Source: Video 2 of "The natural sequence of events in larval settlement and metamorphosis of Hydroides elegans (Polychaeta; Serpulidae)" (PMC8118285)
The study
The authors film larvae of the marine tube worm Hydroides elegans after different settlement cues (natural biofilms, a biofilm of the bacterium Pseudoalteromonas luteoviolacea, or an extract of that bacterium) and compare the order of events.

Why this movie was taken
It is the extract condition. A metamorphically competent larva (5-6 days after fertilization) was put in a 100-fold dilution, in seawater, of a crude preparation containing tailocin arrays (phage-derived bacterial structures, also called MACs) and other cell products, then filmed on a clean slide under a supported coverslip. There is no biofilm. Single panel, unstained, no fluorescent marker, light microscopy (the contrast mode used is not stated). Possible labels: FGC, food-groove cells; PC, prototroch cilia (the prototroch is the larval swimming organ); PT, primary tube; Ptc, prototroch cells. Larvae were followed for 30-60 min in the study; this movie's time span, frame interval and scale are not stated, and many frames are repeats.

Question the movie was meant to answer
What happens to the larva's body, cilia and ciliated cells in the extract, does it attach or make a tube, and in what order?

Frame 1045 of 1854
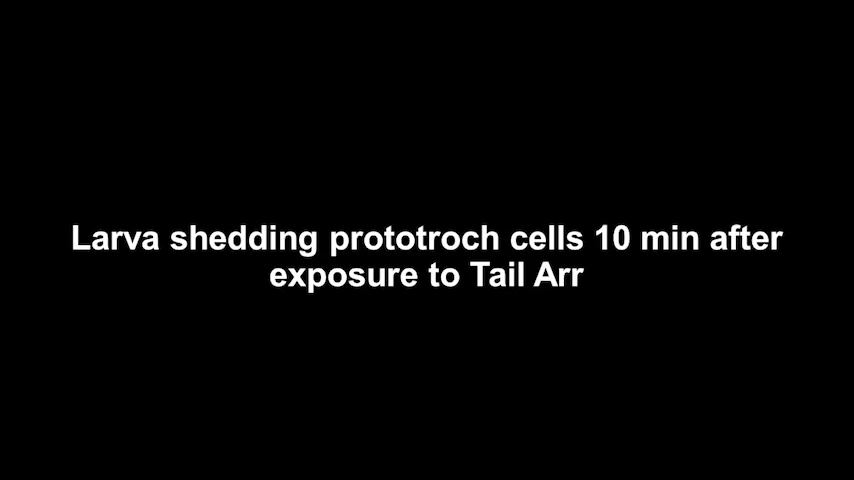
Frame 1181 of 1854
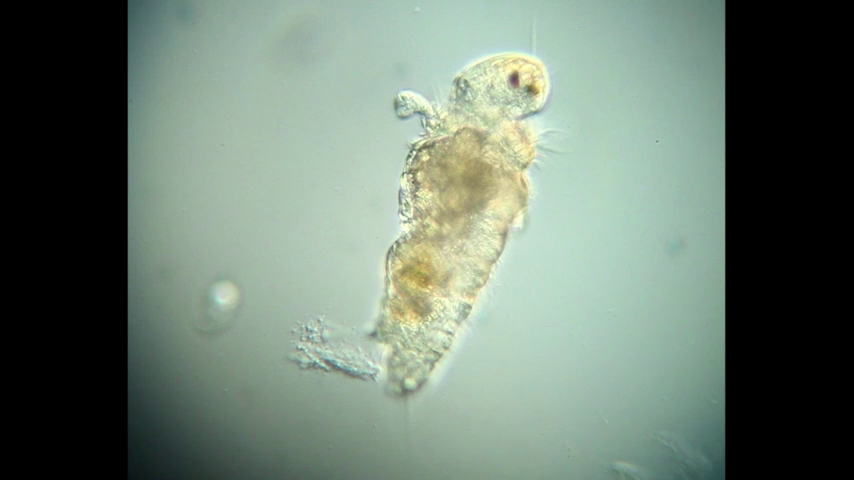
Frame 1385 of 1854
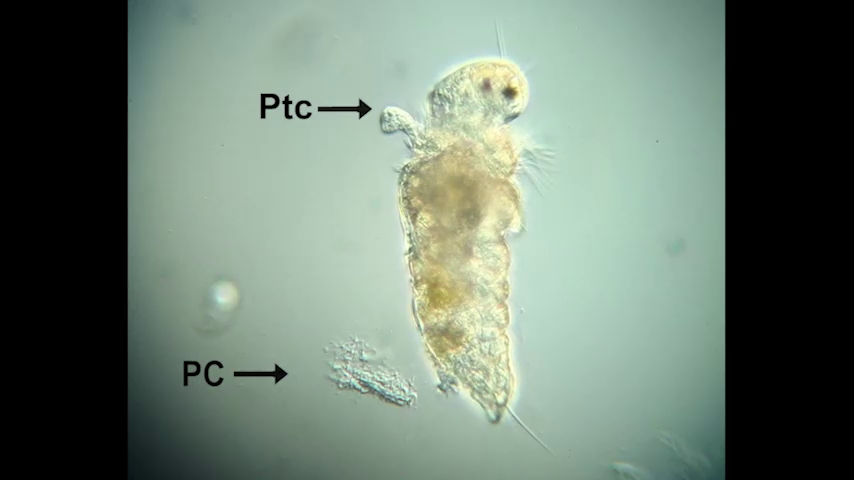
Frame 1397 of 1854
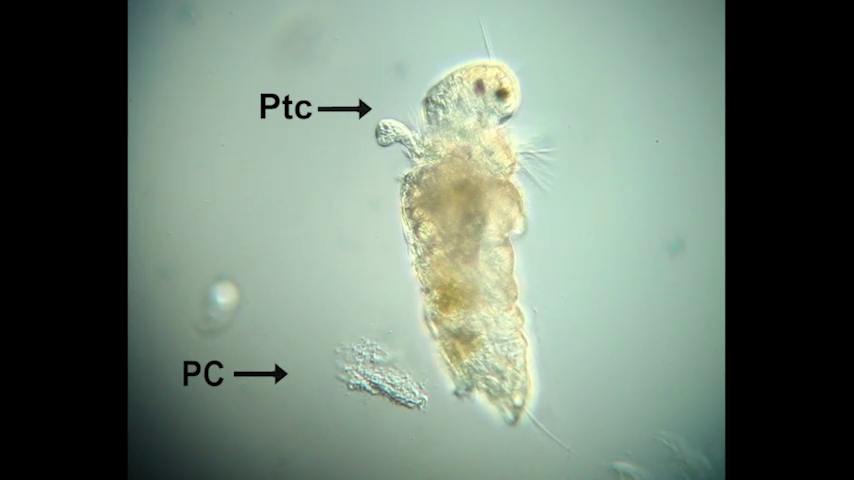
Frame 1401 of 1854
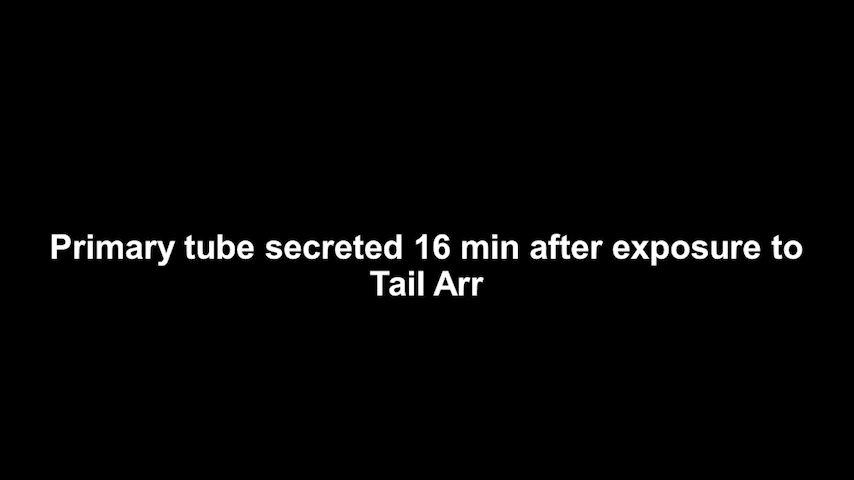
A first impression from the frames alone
Detached prototroch cilia stay together as a compact raft. Seen: the labelled cilia form an oblong, brush-like patch with a granular fringe. The patch keeps its general form while the tail moves away from it. Inference: isolated cilia in water should scatter, so something binds them, either mucus or a shared piece of apical cell cortex shed with the ciliary bases. The second option would be a different event from ordinary deciliation at the ciliary base and could leave cell bodies lacking obvious cilia, like the Ptc mass. A similar clump in the 16-minute scene (1545–1853) suggests the raft may be durable, though it may be another animal.

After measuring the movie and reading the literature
Shed swimming cilia stay clumped after leaving larva
In one filmed tube-worm larva exposed to a bacterial extract, the material labelled as shed swimming cilia moves and keeps its shape as one granular clump; what holds it together was not tested, and cilia that were already bunched before release, perhaps with mucus, are enough to explain it.

What binds the shed cilia was not tested and cannot be from these movies: there is no mucus stain, no basal-body marker and no view of the break point.

What is seen concerns one raft in one larva. The patch labelled PC is granular, two-lobed and about 40 um long. The scene is continuous footage. Two marks inside the raft, searched for independently of its track, were found in 55 of 55 frames, and their separation stayed within 5 pixels of its median in 54; with an early reference frame, in 55. Meanwhile the raft moved about 50 pixels and a droplet on the slide did not. It is not perfectly rigid: separation rises 3-4% and whole-raft correlation is 0.70 in the first half against 0.94 at the end, when compared with a late reference. The 16-minute clump passes the same test in 50 of 78 frames, with 48 of 50 constant; the rest could not be matched, mostly where it looks out of focus. Whether it is the same raft is undecided.

No other movie repeats it cleanly (0 of 3). S3 shows a mixed mass of cells and cilia, S1 no free raft, and S4 and Fig 6B show scattered material.

The best reading is that cilia already bunched are shed in bundles and remain joined. On the larva they already form a stiff granular brush. The paper reports copious mucus, and the contractile arrays bind and pore these cilia (PMC11796346). A granular sheet of shed cilia on natural biofilm, Fig 3B, shows that the extract is not needed. I put this at about 70%.

Against it, the raft is more granular than filamentous, and Fig 2 scores loss of prototroch cells, never cilia, in 19 of 19 extract larvae, at odds with the text and S1 Table, which list cilia loss. The raft may therefore include cell material (about 18%). A torn-off strip of cortex is not excluded (about 10%), but a bald prototroch cell is expected from ordinary shedding too. The argument that free cilia should scatter is weak over a few seconds (inference).

The raft itself is already printed in Fig 4C and a similar sheet in Fig 3B. Only the measured cohesion is added, and it is of modest interest.

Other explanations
(a) The raft contains prototroch cell material, blebs or lysed cells as well as cilia: about 18%. For: granular texture; Fig 2 scores 'prototroch cells' second in 19 of 19 extract larvae and 'prototroch cilia' in 0 of 19; Fig 5B shows cells and fuzz together. Against: authors label this raft PC; text and S1 Table score cilia shedding separately (11 min, range 6-19); the labelled Ptc mass is still on the larva; the attached brush is already granular. (b) A shared sheet of apical cortex with basal bodies is shed: about 10%. For: sheet-like, stable in 54-55 of 55 frames. Against: no plate or membrane resolved; ordinary shedding cuts distal to the transition zone (PMC7093003, Paramecium and other models), and a bald Ptc is expected from that too. (c) Artefact of repeated frames, stage motion or static dirt: below 2%.

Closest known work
Nearest: the source paper PMC8118285 (opened), which prints this raft in Fig 4C and a similar sheet in Fig 3B; what is left as new is only the measurement that it holds together while moving. PMC11796346 (opened, passages): MACs bind and pore the same cilia; no raft or shedding in the passages read. PMC6748791 (opened, passages): Mif1 delivery; no raft in the passages read. PMC7093003 (opened, passages): ordinary deciliation site; different organism, no rafts in the passages read. PMC1615870 (opened, passages): a related serpulid loses its ciliary bands; no rafts in the passages read. Six searches returned no title or opening describing rafts of prototroch cilia; older non-open work was not reachable.

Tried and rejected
Frame repeats (none) and stage drift (static droplet) excluded. Mucus tether to the larva: step correlations of 0.35 and 0.24 rest on poor body matches (median NCC 0.42), unusable. Raft area over time: segmentation worked in only 12 of 55 frames, replaced by the two-mark test. Free rafts in S1: not found. Same raft at 10 and 16 min: undecidable. Uniqueness to the extract: dropped because of Fig 3B.

